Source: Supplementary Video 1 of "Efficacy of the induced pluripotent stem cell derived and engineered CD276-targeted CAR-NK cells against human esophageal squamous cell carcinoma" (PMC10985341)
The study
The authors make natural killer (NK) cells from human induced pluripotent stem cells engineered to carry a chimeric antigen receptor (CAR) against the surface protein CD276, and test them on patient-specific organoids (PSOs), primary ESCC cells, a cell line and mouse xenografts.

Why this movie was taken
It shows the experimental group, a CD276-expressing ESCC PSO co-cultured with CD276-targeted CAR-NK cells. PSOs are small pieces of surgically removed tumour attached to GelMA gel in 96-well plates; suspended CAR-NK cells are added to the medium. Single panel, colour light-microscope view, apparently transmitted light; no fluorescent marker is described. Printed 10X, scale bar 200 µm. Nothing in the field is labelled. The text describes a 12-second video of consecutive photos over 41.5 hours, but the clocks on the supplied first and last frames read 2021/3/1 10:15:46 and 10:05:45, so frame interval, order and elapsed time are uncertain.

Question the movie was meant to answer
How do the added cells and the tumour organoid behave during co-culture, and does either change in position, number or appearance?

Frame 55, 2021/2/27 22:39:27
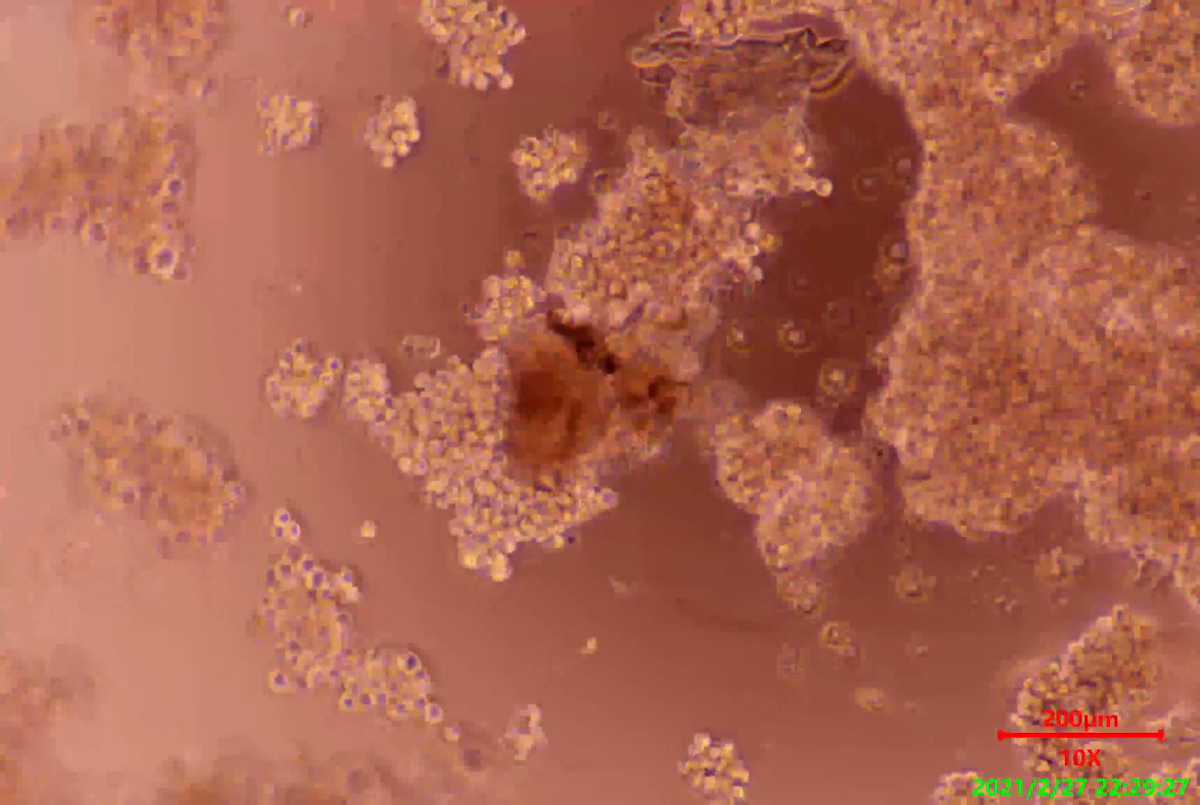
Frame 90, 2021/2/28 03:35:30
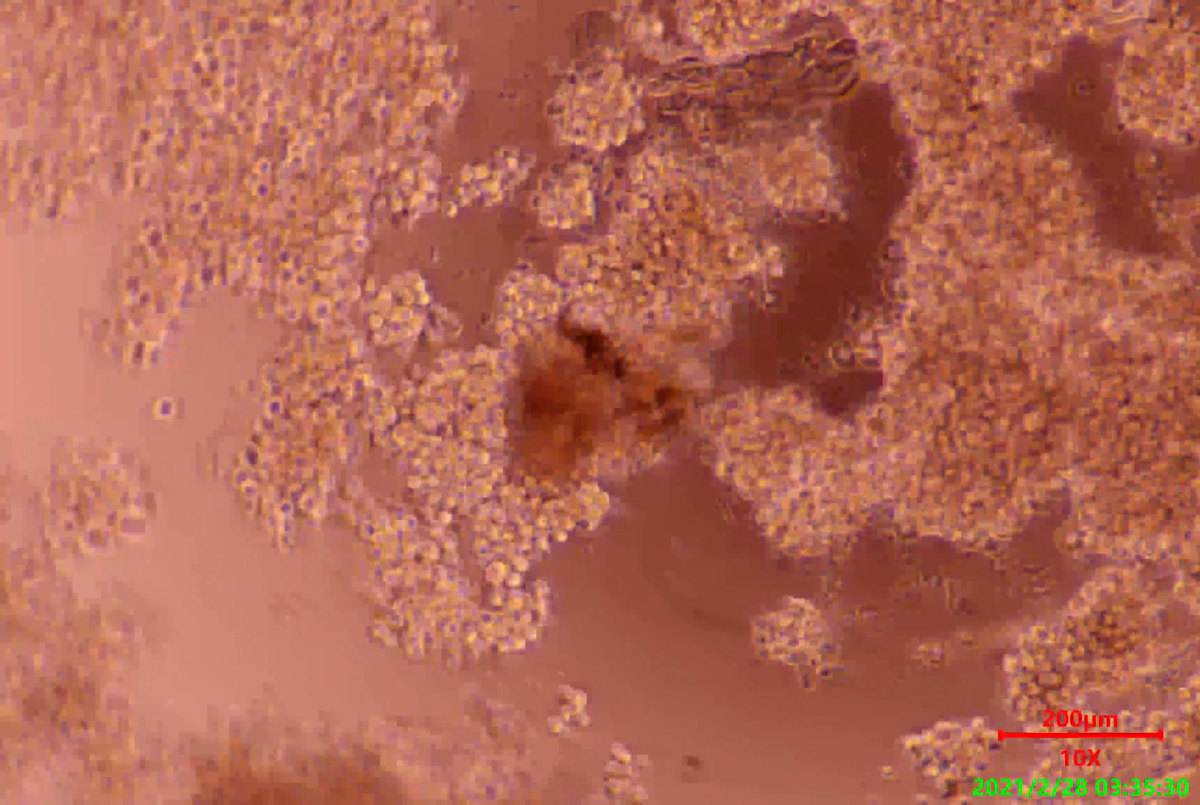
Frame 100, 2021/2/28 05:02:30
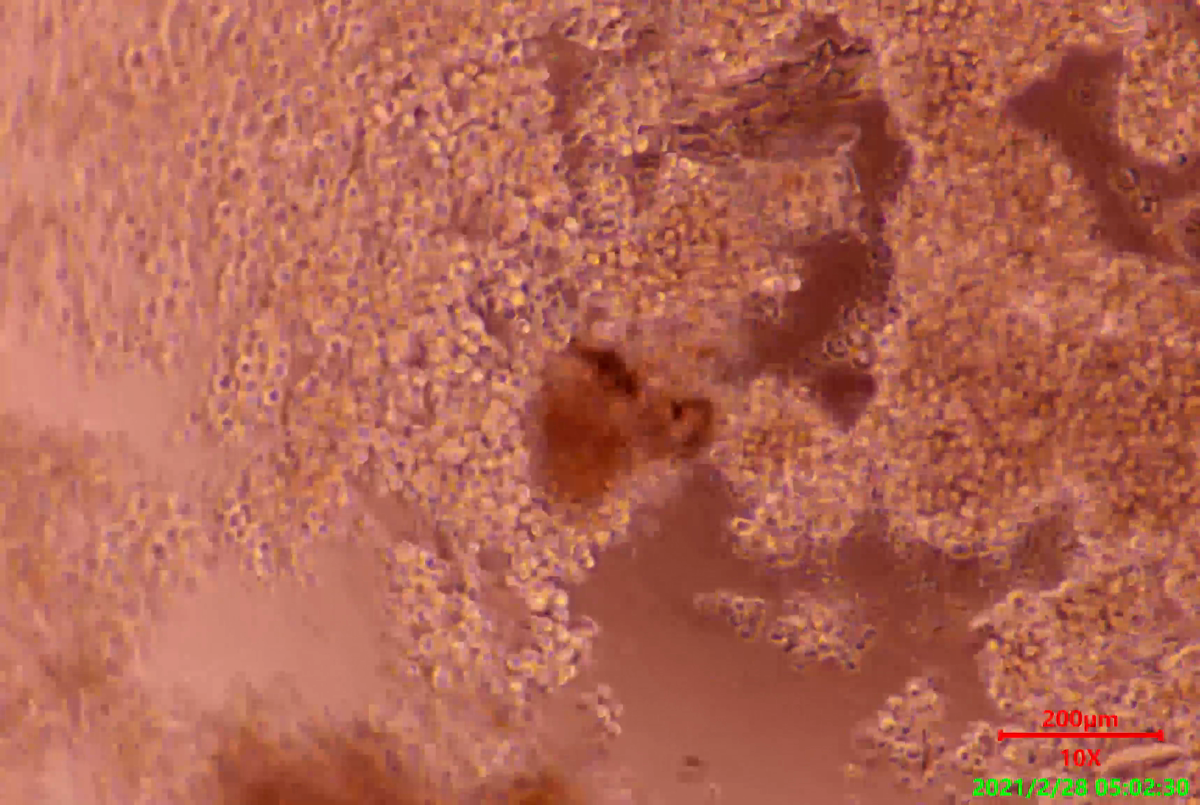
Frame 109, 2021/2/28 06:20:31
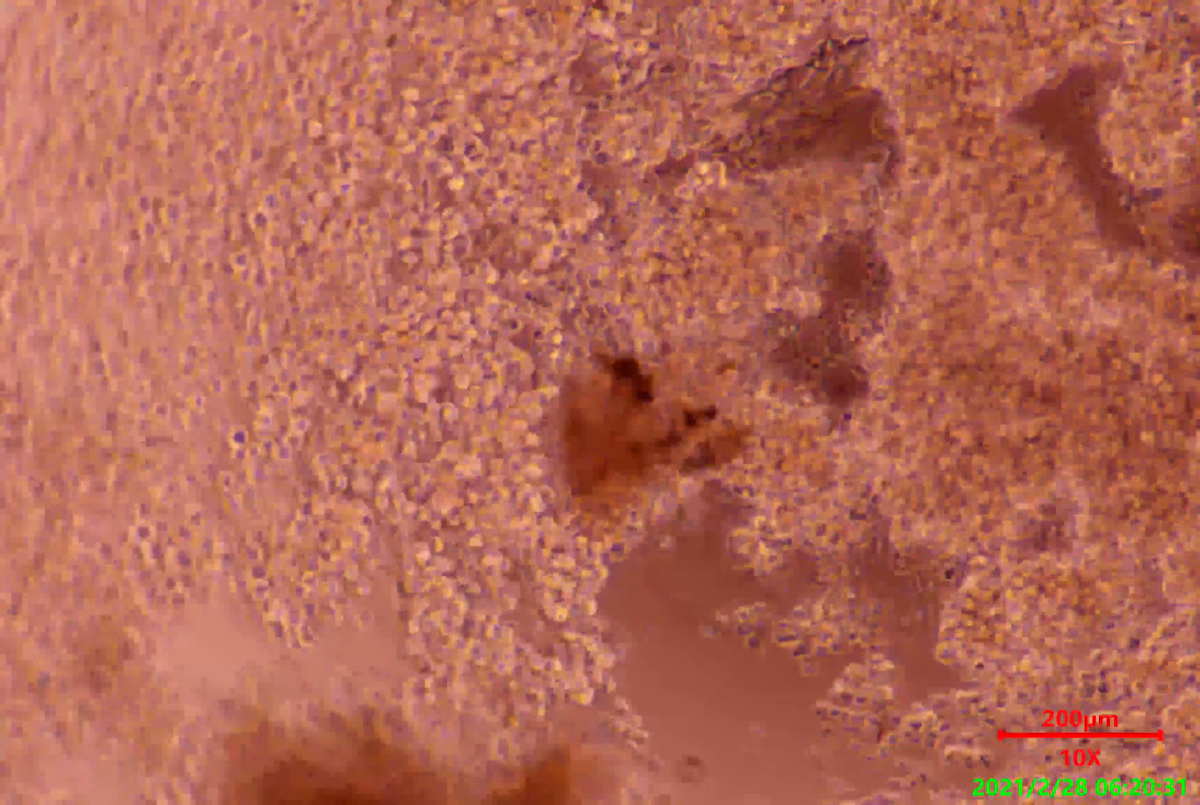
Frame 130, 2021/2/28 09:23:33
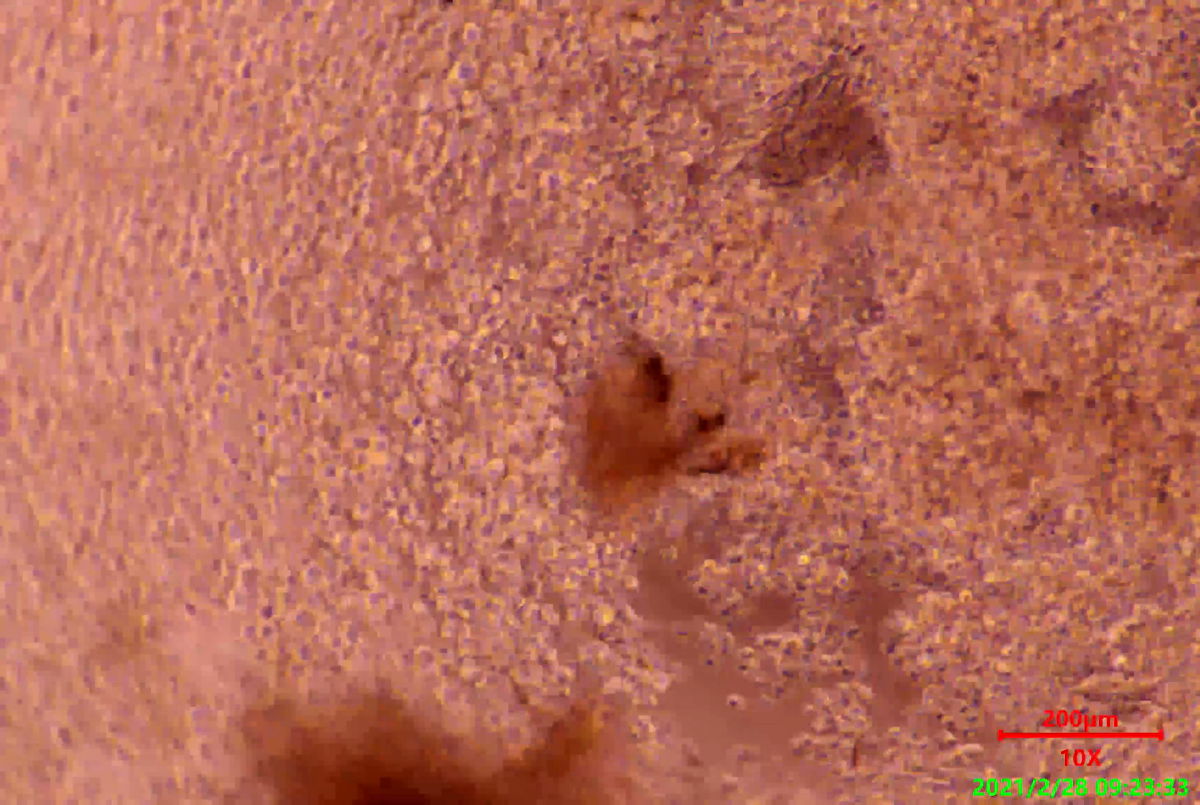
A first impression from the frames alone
Arrival of the sheet, start of fragment movement, tissue entry and film reorientation fall in one short episode, as if the gel slipped or folded. Seen: after more than 12 h with the fragment nearly still, several things happen within about 3-4 h. A broad, initially blurred cell sheet sweeps in and sharpens. The second mass enters the field. The fragment starts to move with its neighbours, its side lobe opens, and the film above swings round. Afterwards all of this slows. Inference: independent crawling cells would not readily synchronise these changes. A single mechanical event, such as gel detaching, sliding or folding and carrying cells and tissue, would. If so, much of the apparent gathering of CAR-NK cells at the tumour is passive carriage on the substrate and not homing. The notes treat gel shift as one possibility, but the coincidence itself is unexplained.

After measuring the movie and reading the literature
Cell layer flows in as tumour fragment shifts
In one movie, over about four hours, the surrounding cells slide in from the left largely as a single layer and the tumour fragment shifts with them, so this part of the apparent gathering is mostly bulk movement; what drives it was not tested, and a whole-field slip of the gel does not fit.

What cannot be tested comes first: this is one episode in one movie, with unlabelled cells, no gel beads, no z-stack and no comparable control movie. Videos 2 and 3 show no such flow (0 of 2) but contain no organoid.

The first reader saw many changes fall together around frames 86-112 and proposed that the gel slipped or folded. The burst is real. Left-field cells drift rightward for hours, accelerate, turn downward and stop near frame 112; coherence reaches 0.92 against 0.35-0.55 early. All 42 left and 35 centre windows move at 2 px/frame or more, against 4 of 18 on the right. The fragment shifts 51 px, fastest at frame 100. There is no splice or brightness jump.

Do the cells travel together? Over 8 frames, 579 of 588 sheet points that could be tracked both ways moved within 45 degrees of the common direction; 358 of 946 seeds were lost. Single-frame departures from neighbours were 2.6 px at frames 96-100, as in the static right sheet and below the 9-13 px of early cells. Neighbour retention (0.78-0.87) did not exceed controls (0.88-0.94), which are biased toward stationary survivors, so it proves nothing. The layer-like motion rests on direction and residuals.

Is it one rigid slip? A whole-field slip does not fit: the right side hardly moves, bottom-right cells move up-left, and the second mass, present since about frame 60, rises while the sheet descends. A background speck stays put, though it may not be on the gel. Local detachment under the left and centre remains possible.

Does the sheet push the fragment? The gap beside it fills between frames 88 and 96 as the fragment starts, and left windows peak earlier (median 91 against 97). But ranges overlap, and 22 of 35 centre windows start before frame 90; the film creeps earlier still. Pushing is therefore my preferred inference, at about 50%. Local gel movement, swarming and common pulling remain.

The paper reports CAR-NK gathering and infiltration, not this flow or displacement. In Figure 2A, the one iPS-NK tumour well shown also goes from clumps to a lawn, so a lawn alone does not indicate CAR targeting. The viability and lysis assays are untouched. Displacement as an organoid-imaging confounder, T-cell swarming and bulk convection in aggregates are all known; this is a new case, with an unknown driver.

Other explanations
1. Gel slip or fold (about 20%). For: abrupt burst, overlapping onsets, shared direction of tissue and cells, film tilt. Against a whole-field slip: 14 of 18 right windows below 2 px/frame, opposed motion at the bottom, static speck. A local detachment or fold under the left and centre is not excluded; speck and arc may lie on plate or optics.
2. Active collective recruitment or swarming (about 15%). For: accelerating convergence, known in T cells. Against: flow turns downward past the fragment and is nearly parallel; the single iPS-NK tumour well in Figure 2A also goes from clumps to a lawn.
3. Contractile aggregate or common pull on sheet and fragment (about 12%). For: overlapping onsets, convergence. Against: no direct evidence of tension.
4. Stage drift (under 2%): cannot give different simultaneous velocities.
Loosening of the fragment by killing may contribute to any of these; there is no death marker.

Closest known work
Nearest for the caution: PMC12859480, TRACE-QC (opened, passages): matrix detachment displaces spheroids and misleads treatment readouts; sparse time points, no immune cell layer. Nearest for the motion: PMC7669268 (opened, passages): CTLs and CAR T cells swarm to tumouroids by CCL3/CCL4, absent without cognate antigen; here the flow is layer-like and its cause untested. PMC11285874 (opened, passages): PIV separates migration from bulk convective inflow in adherent aggregates, about 15 um/h; different cells and slower. PMC10985341 (opened): same movie, gathering reported, no flow analysis. Left as new: the measured collective-flow episode around a tumour fragment in this one movie.

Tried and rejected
Threshold segmentation of the fragment merged with background. First speck seed failed; replaced in a check, where matches outside about frames 60-120 are poor (frame 40: 10 px off, 0.79; frame 50: 14 px off, 0.59) and frame 115 read 3 px. The arc is a weak mark: rows 623-629 in 9 of 10 frames, 612 at frame 100. Backward tracking of the second mass matched poorly (0.55). Neighbour retention was tried as proof of passive carriage and rejected: no separation from controls. Early 8-frame controls suffer survivor bias; the early right sheet gave only 7 usable points of 262. Film angle is noisy. Searches for concave-gel or settling artefacts found nothing relevant.

